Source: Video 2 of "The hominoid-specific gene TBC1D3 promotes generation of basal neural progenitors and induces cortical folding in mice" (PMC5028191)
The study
The authors express the human gene TBC1D3, which is absent from the mouse genome, in neural progenitors of the embryonic mouse cerebral cortex by in utero electroporation, and test what it does to cortical development.

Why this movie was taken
It is the TBC1D3 condition of a pair of slice recordings; the other is a vehicle control. Mouse embryos were electroporated at E13.5 with pCAGGS-TBC1D3-IRES-EGFP, so green (EGFP) marks the shape of cells that received the plasmid. Brains were cut at E14.5 into 300 µm slices, cultured 2–3 h, then imaged by confocal microscope with a 10x objective (zoom x2). The methods give 20 min intervals for 14 h; no clock is printed, and many movie frames are repeats. Single panel; the pial side appears to be up and the ventricular side down (inferred from the arrowheads). White arrows and cyan and red arrowheads were added by the authors to mark cells they followed. Scale bar 50 µm.

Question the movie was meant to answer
How do the labelled, TBC1D3-electroporated cells, in particular those marked, behave over time in the slice?

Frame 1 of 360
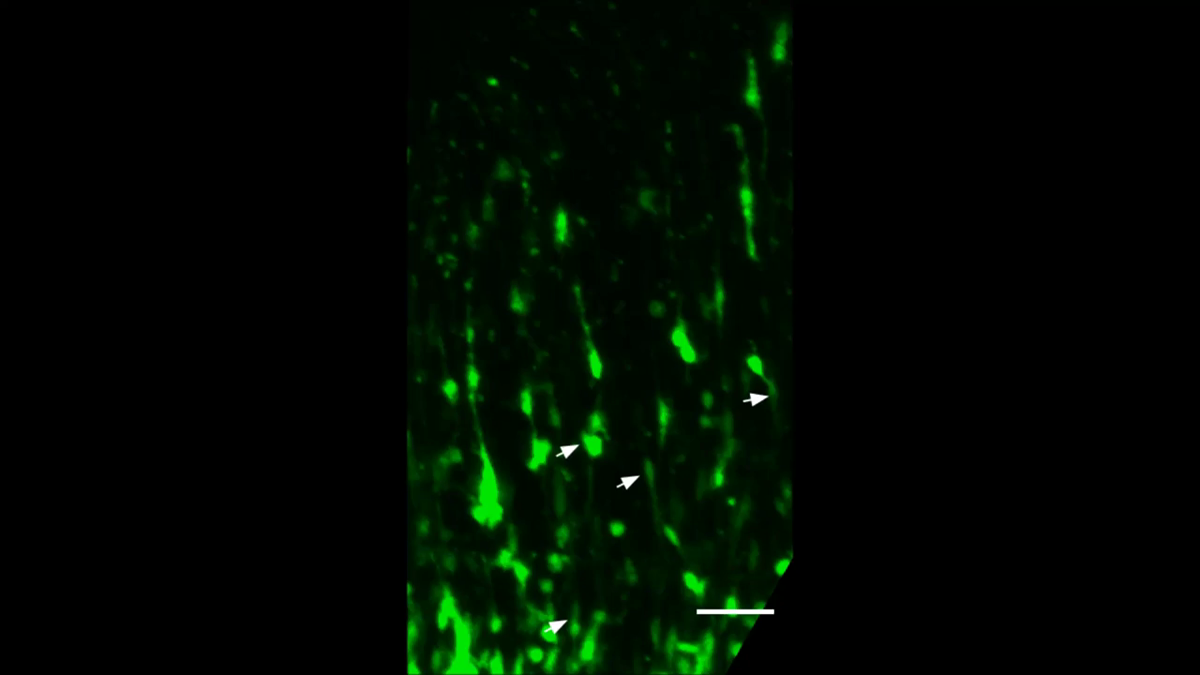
The embryonic mouse cortical wall is built around radial glia, the neural stem cells. Their somata sit in the ventricular zone, anchored to the ventricle by a short apical process, while a long basal process reaches toward the pia. They normally divide at the ventricular surface, and their daughters either stay as progenitors or detach and move basally as intermediate progenitors or young neurons. Outer (basal) radial glia, which leave the ventricle yet keep dividing, are rare in mouse and abundant in human cortex. The experiment asks whether TBC1D3, a gene mice lack, changes how progenitors detach, move and divide.

About a day after electroporation, EGFP reports which cells took up the plasmid and fills their shape; it does not show where TBC1D3 protein sits. Labelled cells crowd the ventricular side and thin out toward the pia, as expected if the plasmid entered at the ventricle and progeny have begun moving outward. Many are spindle-shaped and radially aligned, some with pia-directed processes. Of the marked cells, at least two seem to trail a thin process toward the ventricle, so they may still be attached or be withdrawing. Shape alone cannot separate progenitors from migrating neurons; retraction, soma movement and division will be more informative.

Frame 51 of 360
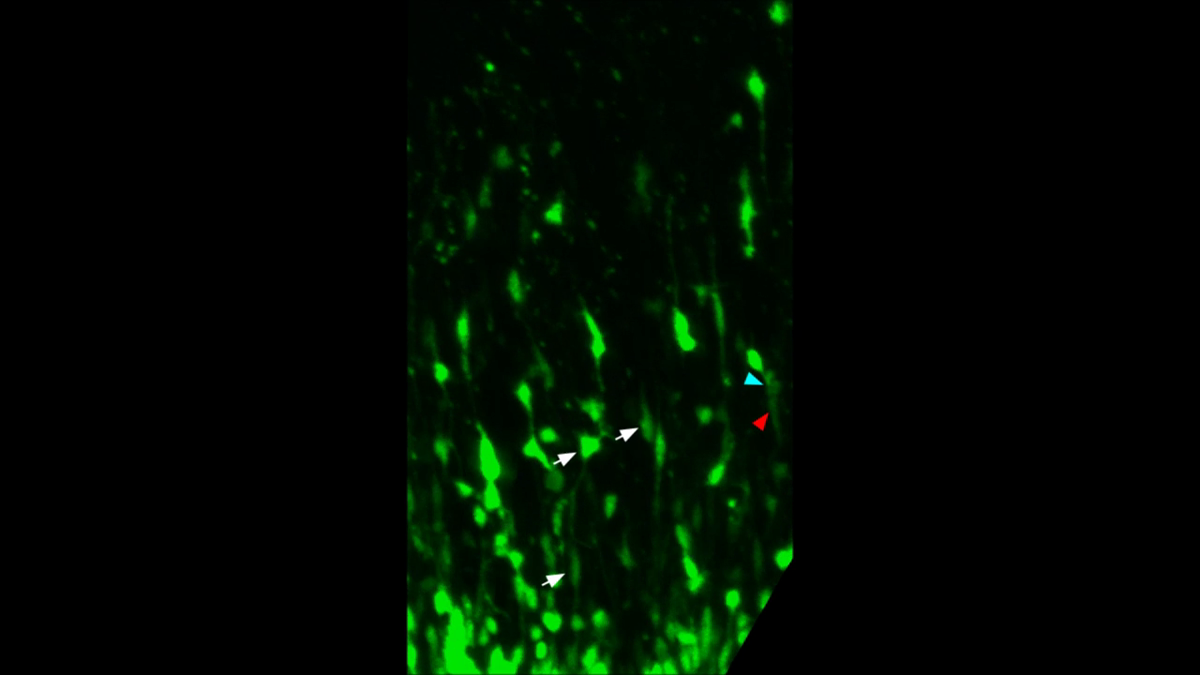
A marked cell well away from the ventricle appears to divide. About 40 minutes in, it draws up from an elongated shape into a compact one beside its brighter neighbour, and by the next time point, at about an hour, the authors mark two faint bodies, one pial and one ventricular. If these are sister cells, the parent divided outside the ventricular surface, as basal progenitors do. The pair lies roughly along the radial axis, but the overlapping neighbour makes the split hard to confirm, and their fate is still open.

Two other marked spindle cells move their somata toward the pia by about 30 µm in under 2 h, one of them mostly in the last hour. The whole tissue also shifts pialward by about 7 µm, so their own advance is nearer 25 µm. This fits actomyosin- or microtubule-driven soma translocation, but migrating neurons and interkinetic progenitors could also do it. The remaining marked cell hardly advances. It briefly extends a side process while keeping a thin ventricle-directed one, so it has not fully withdrawn. Nearby, a crowded clump resolves into several somata, through division or simply cells separating.

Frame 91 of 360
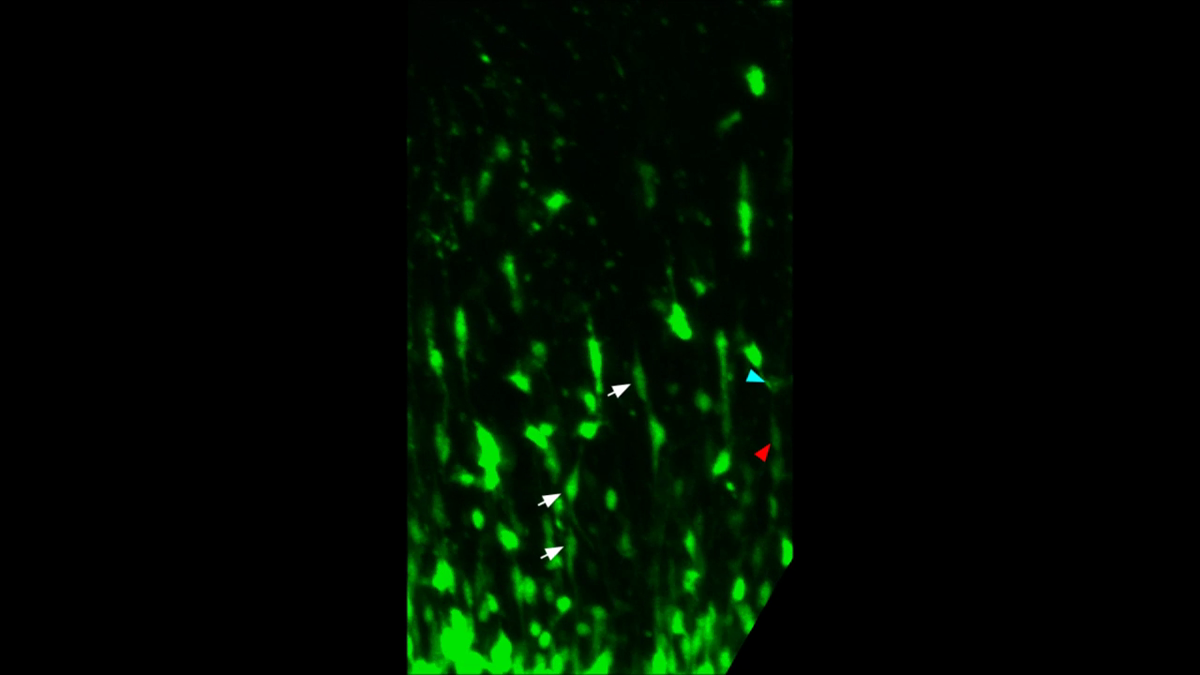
Labelled cells now move both ways along the radial axis. The central marked cell, which had hardly advanced, stretches toward the ventricle, and a dimmer spindle then pulls free and slides along the ventricle-directed process. A brighter body stays behind with the side process. This could be a division, but I see no clear mitotic rounding, so two overlapping cells separating is equally possible. My earlier note gave both processes to one cell; they may belong to two.

The presumed sister pair roughly doubles its separation. The pial body stays put while the ventricular one shifts steadily toward the ventricle, which supports two separate cells without proving the division.

The other two marked cells continue pialward, the more ventricular one slowly. Opposing movements among neighbours argue against slice drift; each soma is probably pulled by its own cytoskeleton. Near the pia, an unmarked cell loses its visible trailing process and becomes compact, either through retraction or by preparing to divide.

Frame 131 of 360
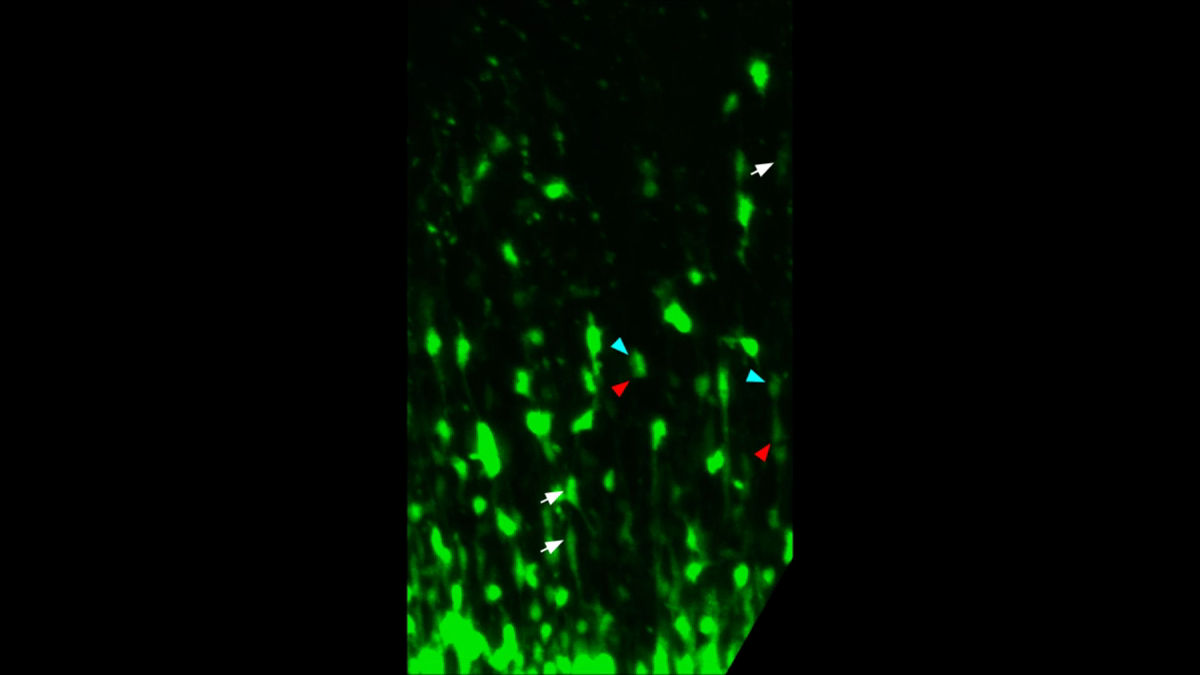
The most pial of the marked spindle cells from earlier now divides, well away from the ventricle. After its pialward advance, it draws in its elongated shape and becomes a compact, rounded soma, as cells do on entering mitosis. Within about 40 minutes, two small bodies sit in its place, stacked along the radial axis, so the spindle probably lay roughly radially. They still touch at the end. This is a clearer division than the first pair, because rounding precedes the split. Translocation followed by division away from the ventricle fits basal progenitors, including outer radial glia, but EGFP shows neither identity nor fate. The soma barely moves just before rounding, so I see no abrupt mitotic jump here.

The earlier presumed sisters stop separating, and the gap between them narrows from roughly 40 to 30 µm, so their somata are still mobile rather than parked. The two ventricular marked cells stay unrounded and nearly in place, keeping thin ventricle-directed processes. Nearer the pia, a faint unmarked spindle becomes two stacked bodies, possibly another division, though without clear rounding.

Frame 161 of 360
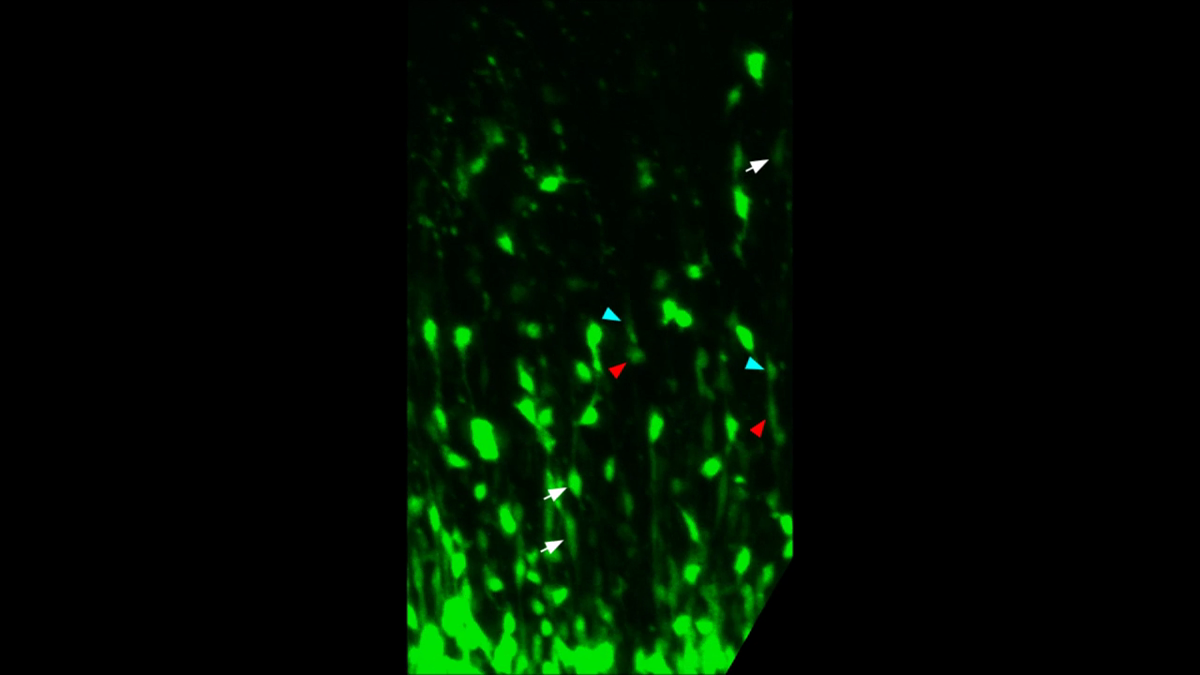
The central daughters separate and take on different shapes. Over about an hour, the touching pair elongates and a clear constriction appears between them. The pial daughter then becomes a slender body with a faint pia-directed process, while its ventricular sister stays compact. This strengthens the case for a completed division outside the ventricular zone. The pial daughter may have inherited the mother's basal process or regrown one. In outer radial glia elsewhere, the process-bearing daughter often stays a progenitor, but shape this soon after mitosis does not settle fate.

Nearby, a bright, unmarked oval cell splits into two abutting bodies along its oblique long axis, probably another division away from the ventricle.

The upper of the two ventricular marked cells loses most of its visible ventricle-directed process and becomes more compact, consistent with retraction or early rounding. Its lower neighbour stays spindle-shaped. Both of the older presumed sisters now edge toward the pia, by roughly 5–10 µm more than the tissue around them. The ventricular one moves slightly further, so the gap between them keeps closing a little. Each is probably translocating slowly along the radial axis.

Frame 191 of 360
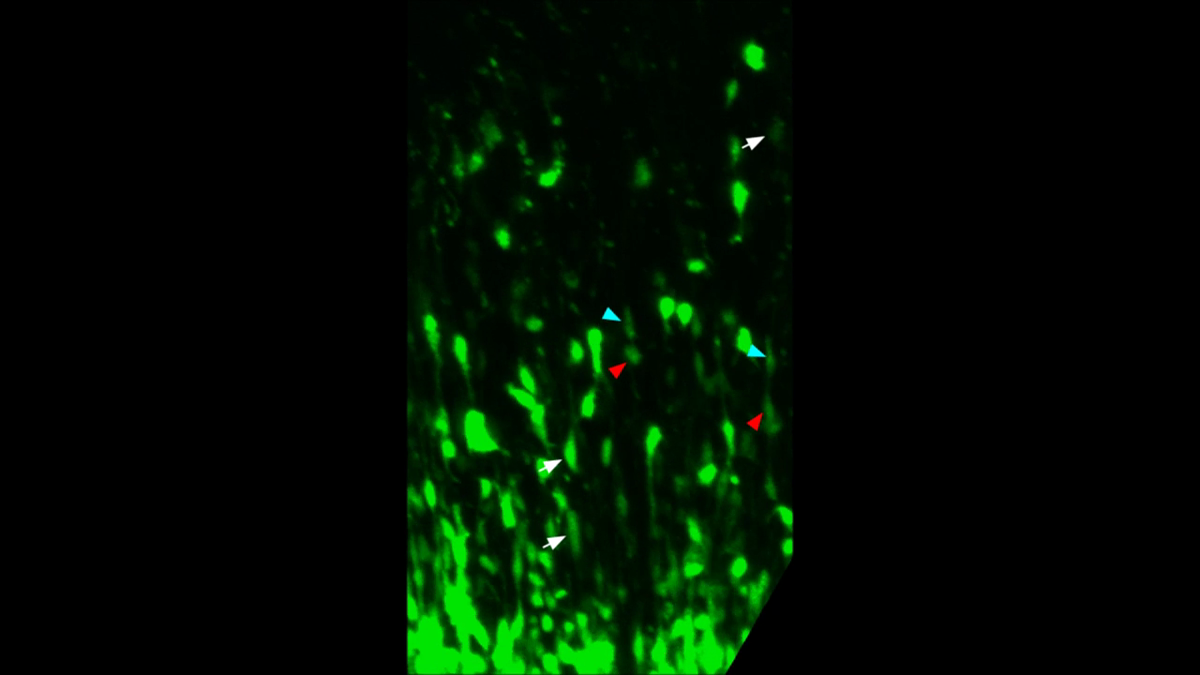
The upper of the two ventricular marked cells moves. It passes through a compact teardrop phase, then stretches back into a spindle and advances stepwise toward the pia, by a bit less than one soma length beyond the small shift shared by its neighbours. It keeps a thin pia-directed process throughout, running past the bright cell ahead of it. Process withdrawal followed by soma translocation is likely, with the cytoskeleton probably pulling the soma into its leading process. A migrating neuron or a basal progenitor could do this, and the brief compact phase did not lead straight to mitosis, though a later division is not excluded. The lower marked cell stays spindle-shaped and hardly advances.

The unmarked oval cell's two halves now sit as distinct round bodies, which strengthens the case for a division outside the ventricular zone. The central daughters have also come clearly apart, the pial one slender and its sister compact; neither divides again. In the older pair, a dim neighbour overlaps the ventricular body, so their spacing is hard to read. A faint marked cell nearer the pia, with a tapered pia-directed tip, advances by about 10 µm more than the tissue around it and shortens. It is too dim to call rounding.

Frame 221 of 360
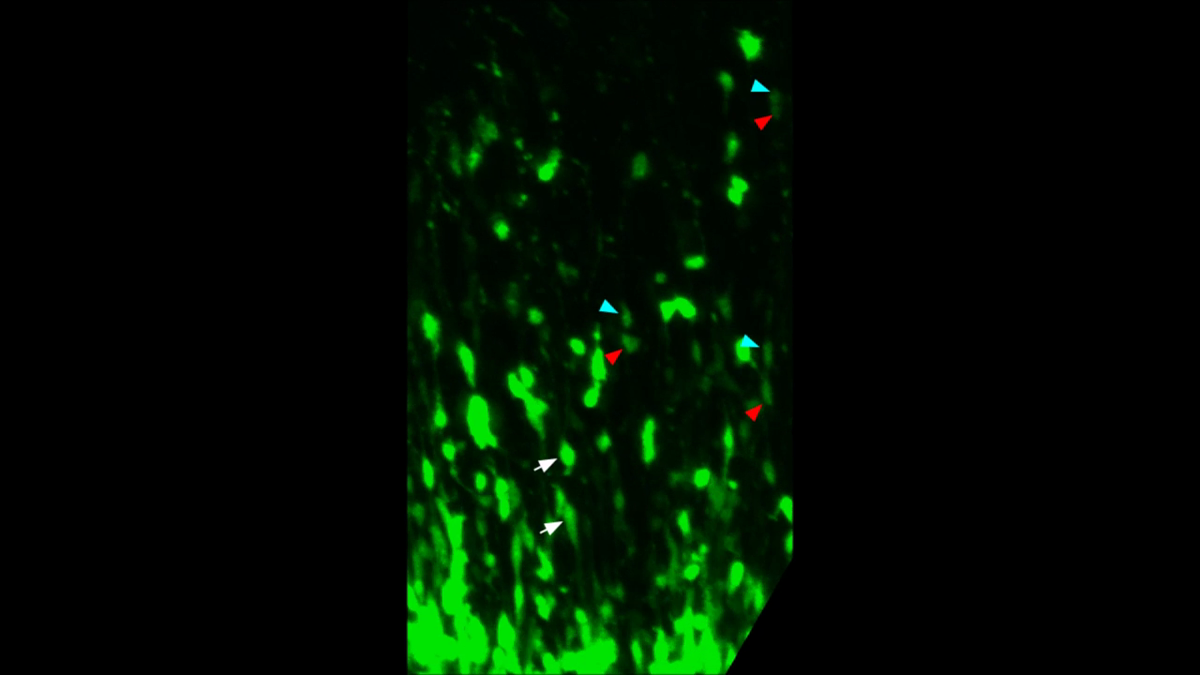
The faint marked cell nearest the pia now makes an abrupt jump and then appears to divide. Within a single time step of about 20 minutes, its soma shifts pialward by about 18 µm, close to one soma length, while neighbours barely move, so drift cannot explain it. It becomes compact, and by the next time point two radially stacked bodies replace it. This resembles mitotic somal translocation, an actomyosin-driven jump typical of outer radial glia in human cortex and also reported in mouse basal radial glia (PMC4529158). The cell is dim, though, and only a short, faint pia-directed tip shows before the jump, too little to confirm that identity.

A brighter unmarked cell nearby gives clearer evidence of mitosis. It loses its trailing process, rounds up for roughly 40 minutes without jumping, then becomes bilobed, probably in cytokinesis. Divisions here thus occur both with and without translocation.

The upper ventricular marked cell stalls and grows more compact, so it may be preparing for mitosis. Its lower neighbour edges pialward, still a spindle. Well pialward of them, an unmarked spindle draws in its long ventricle-directed process, as detaching or mitotic cells do. The central daughters remain separate.

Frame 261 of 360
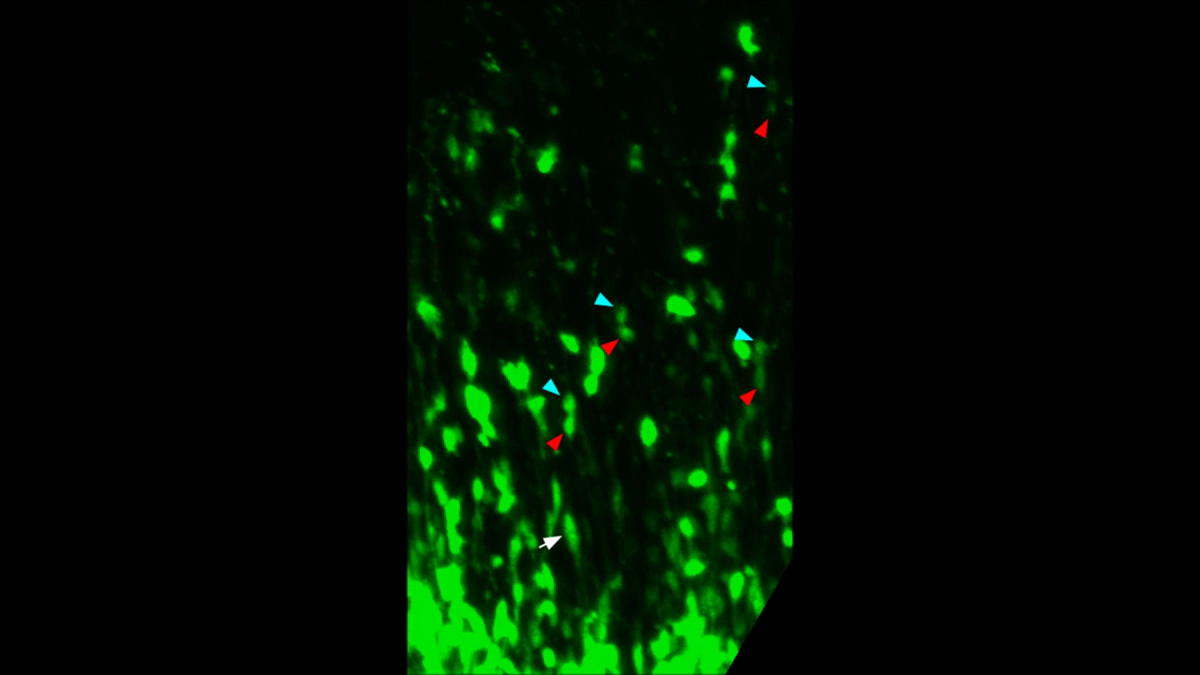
The upper of the two ventricular marked cells jumps and divides, the clearest case yet of translocation-coupled mitosis here. Having stalled as a compact oval, its soma moves pialward by about 14 µm, almost one soma length, within a single step of about 20 minutes, far more than its neighbours, and arrives fully round. At the next time point two round daughters sit stacked along the radial axis, so the spindle probably lay roughly radially. In human outer radial glia such a jump depends on myosin II and its activator ROCK (PMC6710321); that is probable here, but not shown.

Over the next 40 minutes both daughters elongate and their centres move apart while they stay in contact, as cells re-spread after mitosis. Neither shows a fate.

Near the pia, the bilobed unmarked cell resolves into two bodies, supporting completed cytokinesis, and the faint marked pair separates further. The lower ventricular marked cell stays a spindle and pulls clear of an overlapping one, without rounding. The two older sister pairs do the opposite of separating. The central daughters come back almost into contact, and the first presumed pair closes to about 20 µm as its ventricular body advances.

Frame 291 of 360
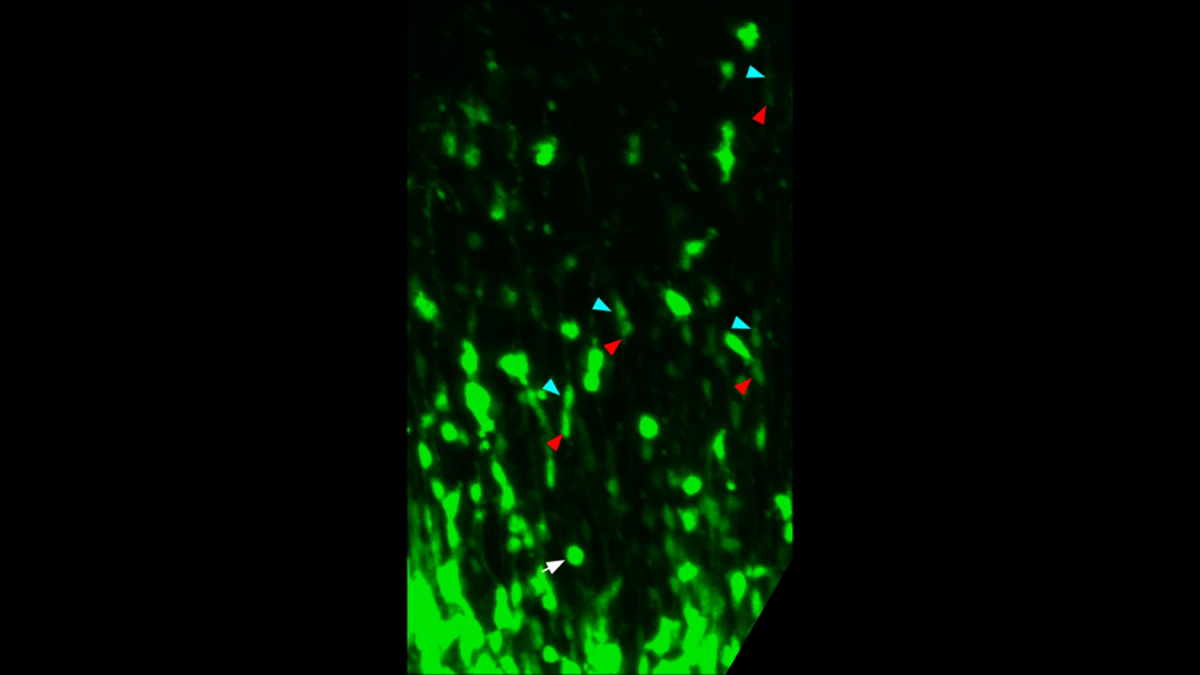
The lower ventricular marked cell, a spindle throughout the earlier notes, now appears to enter mitosis. Its elongated shape and tapered ends persist for the first step, then within about 20 minutes it draws up into a bright oval, and it is fully round by the end. Cortical actomyosin tension probably drives this rounding, but division is not yet visible. As it rounds, the soma centre shifts about 10 µm toward the ventricle in one step, close to one rounded cell diameter. Part of this comes from drawing in the pial end, but the ventricular edge of the soma also advances, so a short translocation toward the ventricle is possible. Basal radial glia can jump in either direction before mitosis (PMC4529158). The pialward jump of its marked neighbour is absent, while an adjacent unmarked spindle slides pialward, arguing against drift.

The neighbour's daughters stretch into slender, radially stacked bodies, consistent with post-mitotic re-spreading. The central pair's pial daughter also stays slender, with its sister more compact. No daughter divides again. The unmarked cell that lost its ventricle-directed process is now also round.

Near the pia, the unmarked bodies I read as resolved daughters merge into one irregular outline, so that separation is less secure than I stated, though they may simply be touching.

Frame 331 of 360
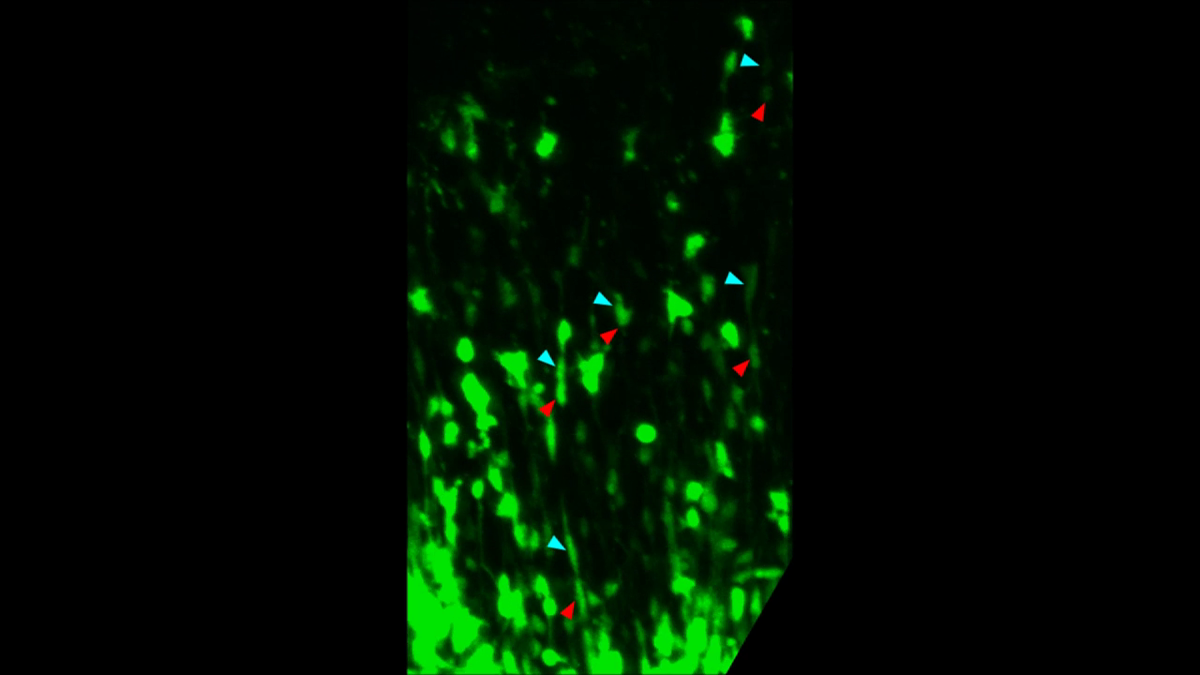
The last undivided marked cell completes mitosis just pialward of the crowded ventricular side, confirming that its rounding was mitotic entry. Within the next step of about 20 minutes the round cell becomes a radially elongated body that the authors mark as two, and by 40 minutes later it has resolved into two stacked spindles. Over the following step they separate further, and a fine process extends pialward from the upper one. They are probably rebuilding their interphase cytoskeleton. No pialward jump preceded this division, so translocation toward the pia does not accompany every division here.

Older daughters behave differently. The pair from the jumping cell advances pialward together, by about one soma length, mostly late on; a round cell just ahead barely moves, so this is active migration. In the first presumed pair, the pial body stretches into a long, faint strand and moves outward while its sister lags, so a gap that had been closing reopens to more than 50 µm. Progenitors or young neurons could do either. The central pair remains in place, but its two bodies close into one outline with a pia-directed process, touching or overlapping in depth.

